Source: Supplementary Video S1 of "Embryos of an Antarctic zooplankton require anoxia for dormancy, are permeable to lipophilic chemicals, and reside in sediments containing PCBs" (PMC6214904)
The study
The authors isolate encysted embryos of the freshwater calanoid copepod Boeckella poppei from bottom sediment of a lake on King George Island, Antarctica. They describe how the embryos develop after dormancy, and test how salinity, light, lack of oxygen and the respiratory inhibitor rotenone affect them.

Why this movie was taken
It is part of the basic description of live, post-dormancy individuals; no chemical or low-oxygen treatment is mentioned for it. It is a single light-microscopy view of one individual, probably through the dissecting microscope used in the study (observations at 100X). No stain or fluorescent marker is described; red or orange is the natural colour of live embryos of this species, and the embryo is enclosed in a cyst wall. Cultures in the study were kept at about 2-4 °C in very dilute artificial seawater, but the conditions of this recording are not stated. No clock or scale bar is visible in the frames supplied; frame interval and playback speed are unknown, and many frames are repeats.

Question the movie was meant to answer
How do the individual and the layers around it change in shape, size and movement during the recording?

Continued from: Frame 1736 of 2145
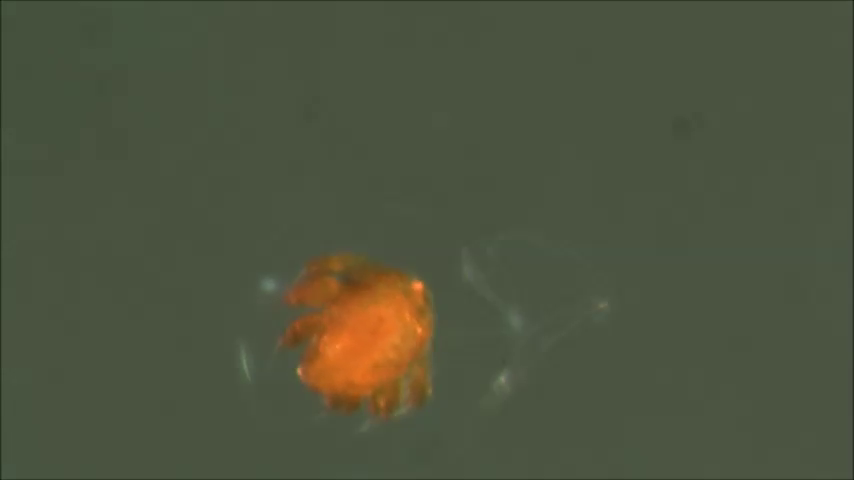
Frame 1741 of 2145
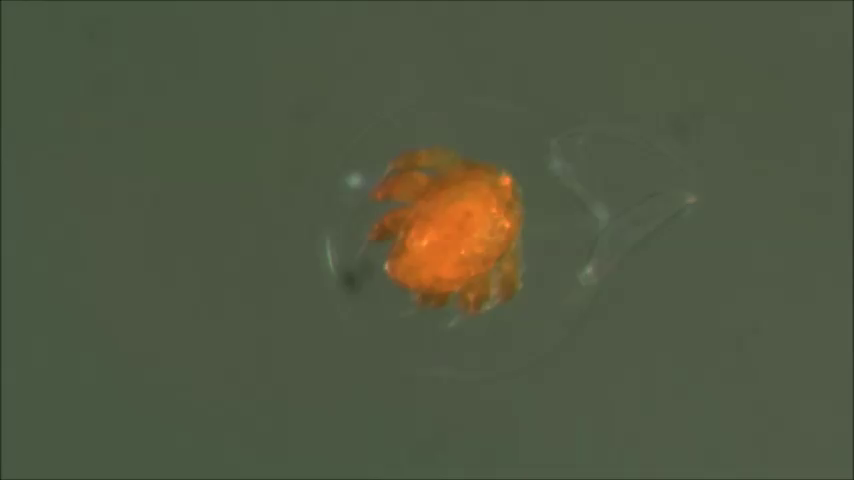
The nauplius is still enclosed in a thin, inflated inner membrane, and it holds its limbs still over these few frames. Faint arcs now lie on all sides of it, outlining a nearly round border a little under twice the body's width. This strengthens the reading that an outer layer slipped off while an inner one stayed swollen. The crumpled sheet sits outside that border as an open, cup-like fold, probably the shed layer still touching or attached to the capsule.

The nauplius, membrane and sheet shift together with their spacing unchanged while dark spots in the optics stay put, so the observer probably moved the dish. The limbs keep the same spread, suggesting a pause between movements rather than sustained beating. Fine pale lines near some limb tips could be setae, the bristles that make naupliar limbs effective paddles, but membrane folds are also possible. The fluid space gives the limbs room to open before escape; I see no tear in the inner membrane, though its border is incomplete.

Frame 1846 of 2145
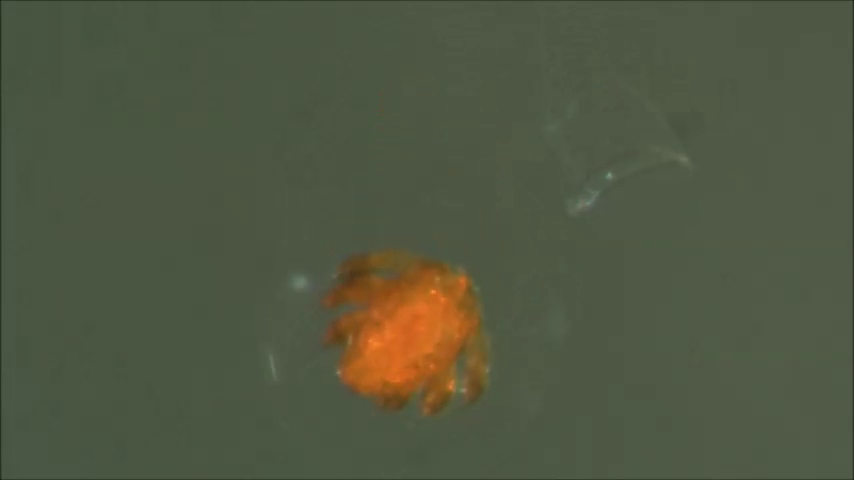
The nauplius is now leaving its loosened outer covering behind while apparently staying inside the inflated inner membrane. The crumpled sheet moves steadily away and then separates faster near the end, turning and flattening from an open cup into a narrower fold. No tether is visible, so any attachment suggested in the last note has probably given way or become too thin to see. Dish movements shift the whole view but cannot explain this change in spacing between the animal and the sheet.

The membrane's highlights travel with the nauplius at nearly constant spacing, and a faint arc persists on the side facing the sheet. The inner layer is therefore probably still swollen, with no clear further expansion.

The limbs on the flank nearer the sheet gradually separate from the body and from one another, while the opposite limbs hold nearly the same spread. Slow muscular extension is plausible, although a small tilt could also open these gaps. No rapid beating is resolved, so drift or water movement could have separated the layers without a swimming stroke.

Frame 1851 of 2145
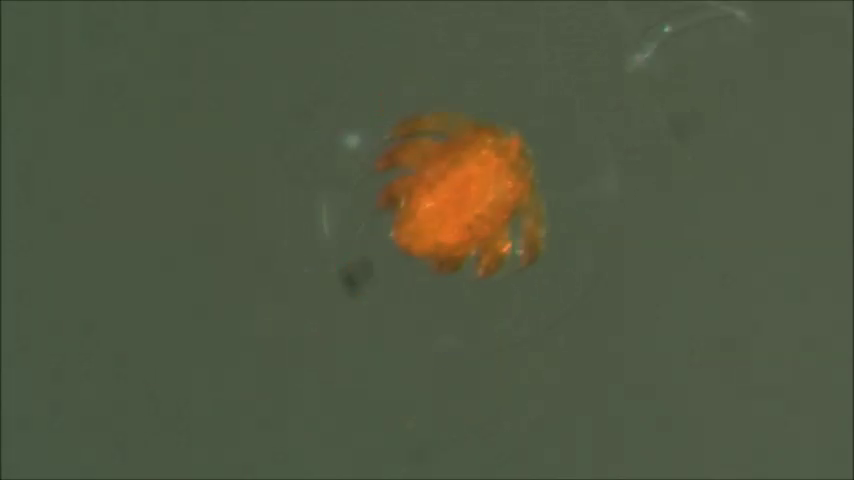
The nauplius pauses again, still apparently inside its inflated inner membrane, with no new hatching step. The animal, the membrane highlights and the discarded sheet all shift together by nearly the same amount while the dark spots in the optics stay put, so the observer moved the dish. The sheet therefore gets no farther away, and the limbs hold their spread, which argues against a swimming stroke or sustained beating.

The move takes the foremost limbs on one flank out from under a dark spot. Their darkness just before was at least partly shading, and the gap between them is now clearer. Three limbs can be told apart on that flank and probably three on the other, the last short and partly hidden. This fits the three pairs typical of copepod nauplii: antennules, antennae and mandibles. They sweep back from the probable head end around a bright central mass, which could be trunk and gut tissue or a remnant of yolk. Faint arcs still surround the animal, but an intact membrane cannot be confirmed.

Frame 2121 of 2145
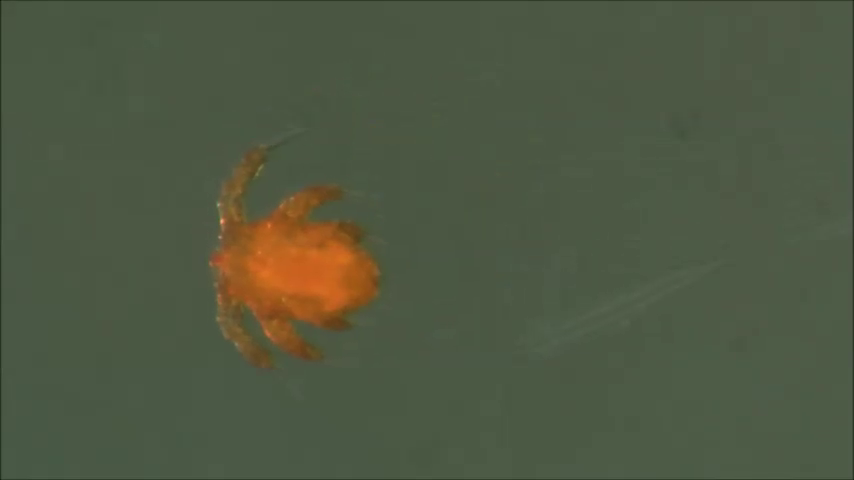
The nauplius has hatched from its inner membrane, after several separate bursts of limb movement inside it. It twitches briefly at the start and then rests for a long time while its limbs open a little. Next, the limbs of one flank blur while those of the other stay sharp, and within a few frames the animal swings round to show three spread pairs: antennules, antennae and mandibles. Long bristles extend from the limbs, supporting the earlier setae reading, and a red spot at the front midline is probably the naupliar eye.

Further turns and strokes follow with pauses between them, and in one the limbs blur strongly while the membrane's highlights stay sharp, so this is fast, muscle-driven beating rather than dish movement. The membrane still surrounds the animal shortly after that stroke. Then, within about four frames, its highlights vanish, the nauplius lies more than two body lengths away with its antennules spread wide, and long, limp, transparent strips trail back toward where the capsule had been. These are probably the collapsed inner membrane, since the earlier discarded sheet had already left view and looked different.

The tear itself is not seen. Most likely, osmotic swelling gave the limbs room and stretched the membrane, and their strokes then broke it. The dense pigment need not mean a large yolk reserve: in this species energy stores are almost used up by the swimming stage (PMC11602222).

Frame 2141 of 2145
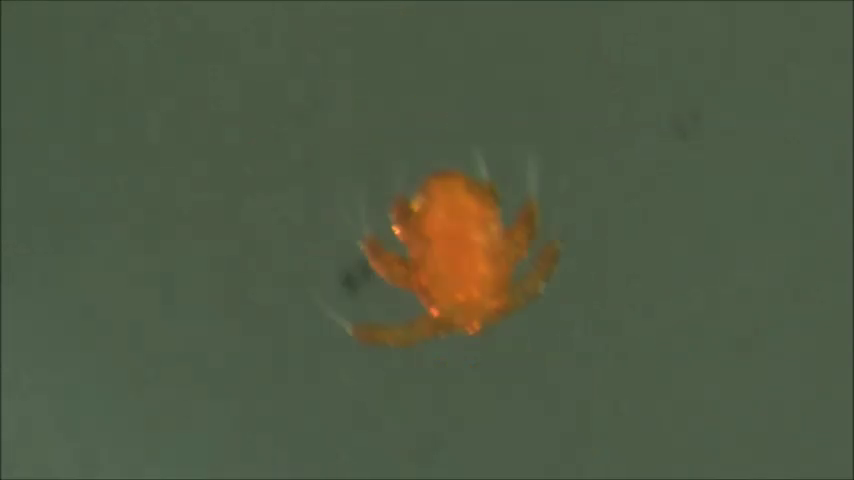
The nauplius is now swimming free, which confirms that hatching is complete. Within a few frames it darts head-first almost out of view, while the limp sheet behind it barely moves. Dish movement or a current would have carried both, so the animal's own limbs must have driven this. No covering goes with it, which supports reading the sheet as the cast inner membrane.

The nauplius then holds nearly still, shifting its limbs only slightly, before travelling again. It turns roughly a quarter circle in all, with one antennule held out sideways and the other swept back. This fits the short jumps of other copepod nauplii, in which all three limb pairs row, with the setae fanned out in the power stroke and collapsed in recovery (PMC3480368). The strokes themselves are not resolved. With the sheet out of view, some later displacement, including a final tail-first shift, could be the observer following it.

The body stays densely pigmented, but colour does not report fuel. In this species energy stores are almost completely used by the swimming stage (PMC11602222), so the larva probably has little reserve behind this activity.

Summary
The embryo emerges in stages: its coverings probably do the early work and its limbs the last step. Times are frame numbers because playback speed is unknown. At frame 1 a compact, yolky embryo nearly fills a stiff outer wall. Between frames 1 and 601 the wall splits on one flank and an inner membrane bulges out, probably swelled by osmotic water entry, while the embryo's own outline grows by about a quarter. By 796–976 the wall gapes and buckles around a hinge. Between 976 and 981 the membrane-bound embryo slips out and the emptied shell springs back. The capsule then nearly holds its size until about 1501–1505, when one layer abruptly gives way; by 1621 its outline is about 1.3 times its former width. By 1736 an outer layer has crumpled aside and limbs have opened; by 1846 the nauplius leaves that layer behind, apparently still inside an inner membrane. Limb bursts with long pauses follow from about 1853, and between 2085 and 2089 the nauplius leaves the last membrane, though the tear is unseen. By 2141 it swims free.

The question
The movie answers this partly: shape and sequence clearly, mechanism and rate not. The outer wall splits, folds open and recoils once empty (291–1141). The embryo's outline enlarges by nearly 40% in area while the wall opens (291–976), then stays almost constant, so it too may take up water. The inner capsule is about 1.4 times the closed shell's width after expulsion, changes little, then enlarges again (1501–1621) without matching growth of the embryo, so that second gain is mostly fluid. The body goes from a compact, lobed oval to a nauplius with three spread limb pairs (1271, 1736, 2121). No limb beats are visible before the shell is shed; limb spreading appears by 1736, fast beating between about 1957 and 2077, and self-propelled swimming by 2141. Osmosis is inferred, the number of membranes is uncertain, and dish movements obscure slow displacement.

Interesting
1. The outer wall closes after the embryo leaves. It may store elastic energy while bent and help squeeze the embryo out. Recoil is clear; its role in expulsion is moderately likely, since a cut or a muscular push is possible. High-speed filming and micromanipulation of empty shells could test it.

2. The capsule swells in two phases separated by a plateau, and the second begins abruptly as a layer gives way, then slows. A stiffer layer may limit the first phase until it splits, perhaps weakened by enzymes or by slowly rising pressure. The second expansion is fairly certain, its cause uncertain. Stepping external osmolarity during the plateau, with electron microscopy of the layers, could separate these.

3. Limbs spread and pause before vigorous beating. Fluid space may give the limbs room to unfold, with motor activity maturing or being triggered late. The order is fairly certain, causation speculative. Energy may matter too, since stores in this species are almost used up by the swimming stage (PMC11602222). Immobilising the muscles with a reversible anaesthetic could show which steps proceed passively; artificially limiting swelling would test whether space is needed.

